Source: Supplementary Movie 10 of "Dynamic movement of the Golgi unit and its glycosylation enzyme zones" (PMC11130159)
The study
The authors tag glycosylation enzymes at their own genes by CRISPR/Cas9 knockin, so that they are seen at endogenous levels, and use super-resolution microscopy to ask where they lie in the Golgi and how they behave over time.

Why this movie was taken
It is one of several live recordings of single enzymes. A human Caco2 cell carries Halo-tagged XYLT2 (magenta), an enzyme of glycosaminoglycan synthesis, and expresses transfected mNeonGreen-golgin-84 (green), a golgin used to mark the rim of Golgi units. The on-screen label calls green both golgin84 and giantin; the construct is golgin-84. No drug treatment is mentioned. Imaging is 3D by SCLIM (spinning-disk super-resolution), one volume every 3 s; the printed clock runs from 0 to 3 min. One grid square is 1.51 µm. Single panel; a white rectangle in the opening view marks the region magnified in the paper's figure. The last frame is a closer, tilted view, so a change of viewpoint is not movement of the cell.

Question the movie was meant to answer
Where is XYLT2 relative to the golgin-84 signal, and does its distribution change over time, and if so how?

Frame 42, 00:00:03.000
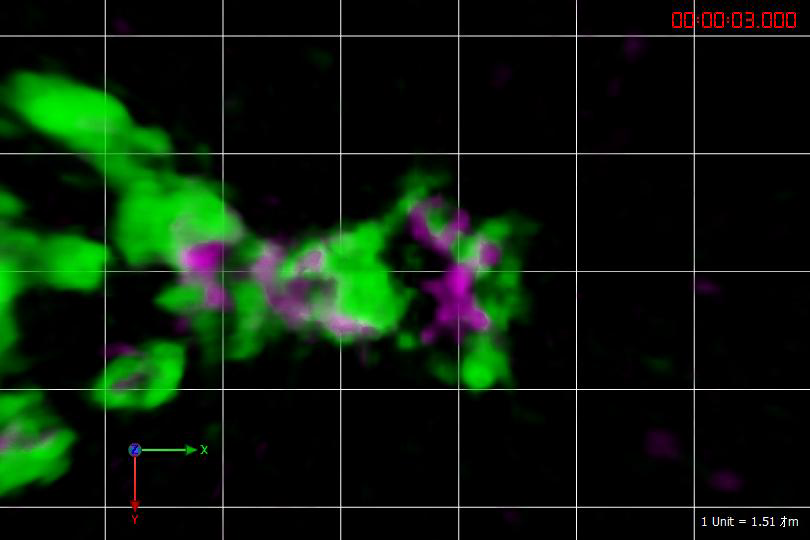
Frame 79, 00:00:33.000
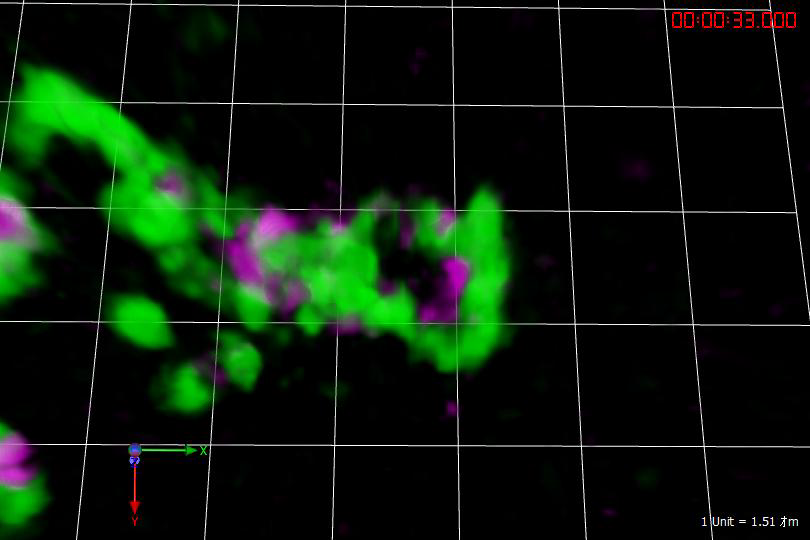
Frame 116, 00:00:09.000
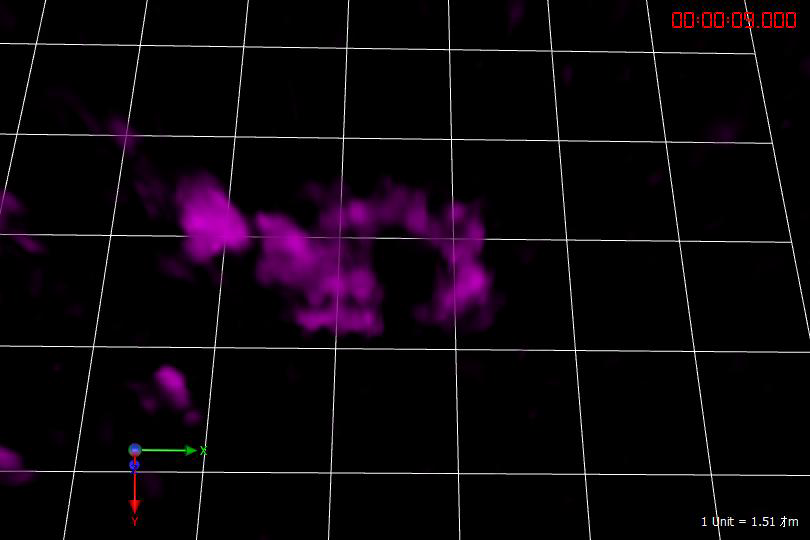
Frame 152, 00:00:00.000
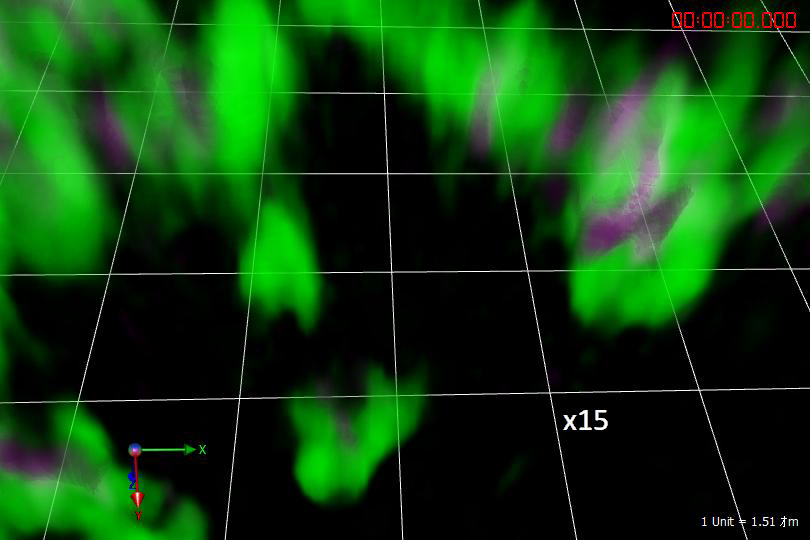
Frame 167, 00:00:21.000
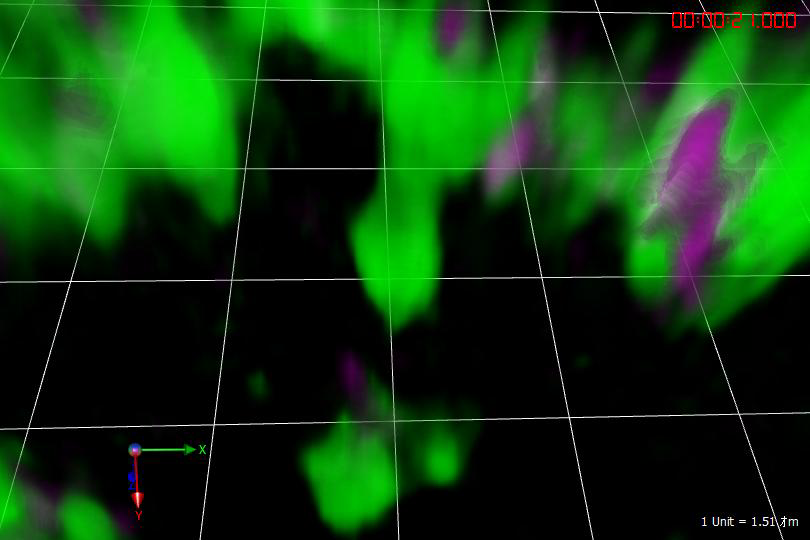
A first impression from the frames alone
The sudden loss of the large unit's enzyme band may be dispersal into a mesh reaching the tip. Seen: in the oblique view a dense XYLT2 band lies between golgin-84 walls at 21 s and is nearly gone at 24 s. In the face-on XYLT2-only replay, the enzyme at 24 s forms a broad mesh across the body-tip gap. It is then weighted to the ribbon-facing side of the body at 33 s, and the oblique view shows a dense flank mass at 42 s. Inference: zooming from the overview suggests that the middle body is the large unit and the tip loop is the far unit, which earlier notes named separately. The two views then describe one event: condensed band, spread mesh, regathering at one flank. Enzyme alternating between condensed and spread states fits lateral flow better than loss. Jagged rendering at 24 s could hide part of the band.

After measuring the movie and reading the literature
Vanishing enzyme band exaggerated by the 3D display
In one cell, at one 3-second step, a band of the enzyme XYLT2 seems to vanish from a Golgi unit, but a replay without the green marker shows the unit keeping about four fifths of its displayed enzyme signal, so the merged 3D display exaggerates a modest change.

XYLT2 starts glycosaminoglycan chains. The first reader saw an XYLT2 band between golgin-84 walls at 21 s, almost none at 24 s, and proposed dispersal as a mesh to the neighbouring tip unit, then regathering on one flank. The decisive test, 3D sums over raw volumes, cannot be run here; everything below is one step in one unit of one cell, in rendered projections.

The observation is largely there. In the oblique view, pure magenta over the large unit falls from 284 to 1, at every threshold tried. By eye the band persists as the frozen 21 s volume is turned, and the zoom identifies the large unit with the middle body. In the XYLT2-only replay, the gap between body and tip is fullest of 12 volumes at 24 s. At 33 s the body is ribbon-weighted, though hardly more than at 0 s.

What fails is the near-emptying. With green switched off, the body keeps 78% (face-on) and 81% (tilted) of its displayed signal and the total changes by 1-2%. Methods say the movies use '3D opacity' display. At 30 s body XYLT2 is the highest of 12, yet the oblique view shows almost none. So the merged view exaggerates; that green occlusion is the cause is inferred.

Several measurements point the other way. Of four volumes with almost no oblique magenta, three have low body signal, so visibility may partly follow content (rho 0.43, p = 0.16, n = 12). Strong XYLT2 pixels fall at 24 s in both angles, body loss matches gap gain (-239, +204), and the XYLT2 pattern change is the largest of 11 steps. A real, modest rearrangement is likely.

It is not shown to be dispersal of the band. A body drop this large occurs in 2 of 11 steps, and the gap was already raised at 18 s, before the loss. Gini and total area show no switch between states. Unit movement, noise and deconvolution are not separated; in Movie 13 dense area and total XYLT2 also swing between volumes. The cycle was seen in none of five other movies, most only viewed.

The paper already says XYLT2 moves rapidly within units, that between-unit movement was too fast for SCLIM, and uses FRAP for exchange between clustered units. Fig. 6b stops at 18 s and crops the tip. What is left is a caution: in these renderings, disappearance of magenta is not disappearance of enzyme.

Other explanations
1. Real dispersal of the band towards the tip, then regathering (0.2). For: body loss matches gap gain, total stable, strong pixels fall, 24 s is the extreme gap volume, pattern change largest of 11 steps. Against: gap already raised at 18 s, before the loss (334, then 232, 436, 252, 298); the body drop is not unique (x0.76 at 9-12 s, x0.78 at 21-24 s: 2 of 11 steps); area above 60 only +3%, Gini 0.316 to 0.295 within its 0.29-0.34 range.
2. Noise, deconvolution or motion during a 3 s scan as main cause (0.12). For: Movie 13 rendered totals swing (0.51 to 0.77 of the first); green also decorrelates (0.42-0.68). Against: total CV 6% here. The two replay angles show one volume, so they do not test noise.
3. The units moved or reshaped inside fixed ROIs. Can coexist; outlines change at each step, not separated.
4. Loss by bleaching or exit (0.03). Against: total -1 to -2% at the step.

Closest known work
Nearest: PMC11130159 (source; opened). Same enzyme, cell and claim: rapid XYLT2 movement within units, exchange between clustered units by FRAP. Left as new: only the accounting of one step in body, gap and tip, and the caution that the merged opacity view exaggerates it.
PMC6294550 (opened, passages): enzymes as central disk or inner ring inside giantin/golgin-84 rings in mini-stacks; same geometry, not second-scale enzyme dynamics in the passages read.
PMC9263219 (review; opened, passages): stacks laterally joined by tubules; its list cites Cole et al. 1996 on Golgi protein mobility, which I did not open.
PMC5499208 and PMC4279998 (abstracts in search only): limits of 3D rendering of fluorescence stacks; not Golgi.
The 2006 Nature Cell Biology paper on uniform Golgi-enzyme distribution is named in the peer review file; not opened.

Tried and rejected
A one-angle artefact at 21 s: rejected by eye, the band persists through rotation. Bleaching or loss: total flat. Different objects in the two views: rejected by the continuous zoom. A wide oblique ROI took in part of the tip and gave false magenta at 18 s; replaced by a tighter one. A regular condensed/spread cycle: not supported by Gini or area, though strong pixels did fall at 24 s. Not possible: true 3D sums; the two XYLT2-only replays stand in, but opacity rendering is not linear in content.

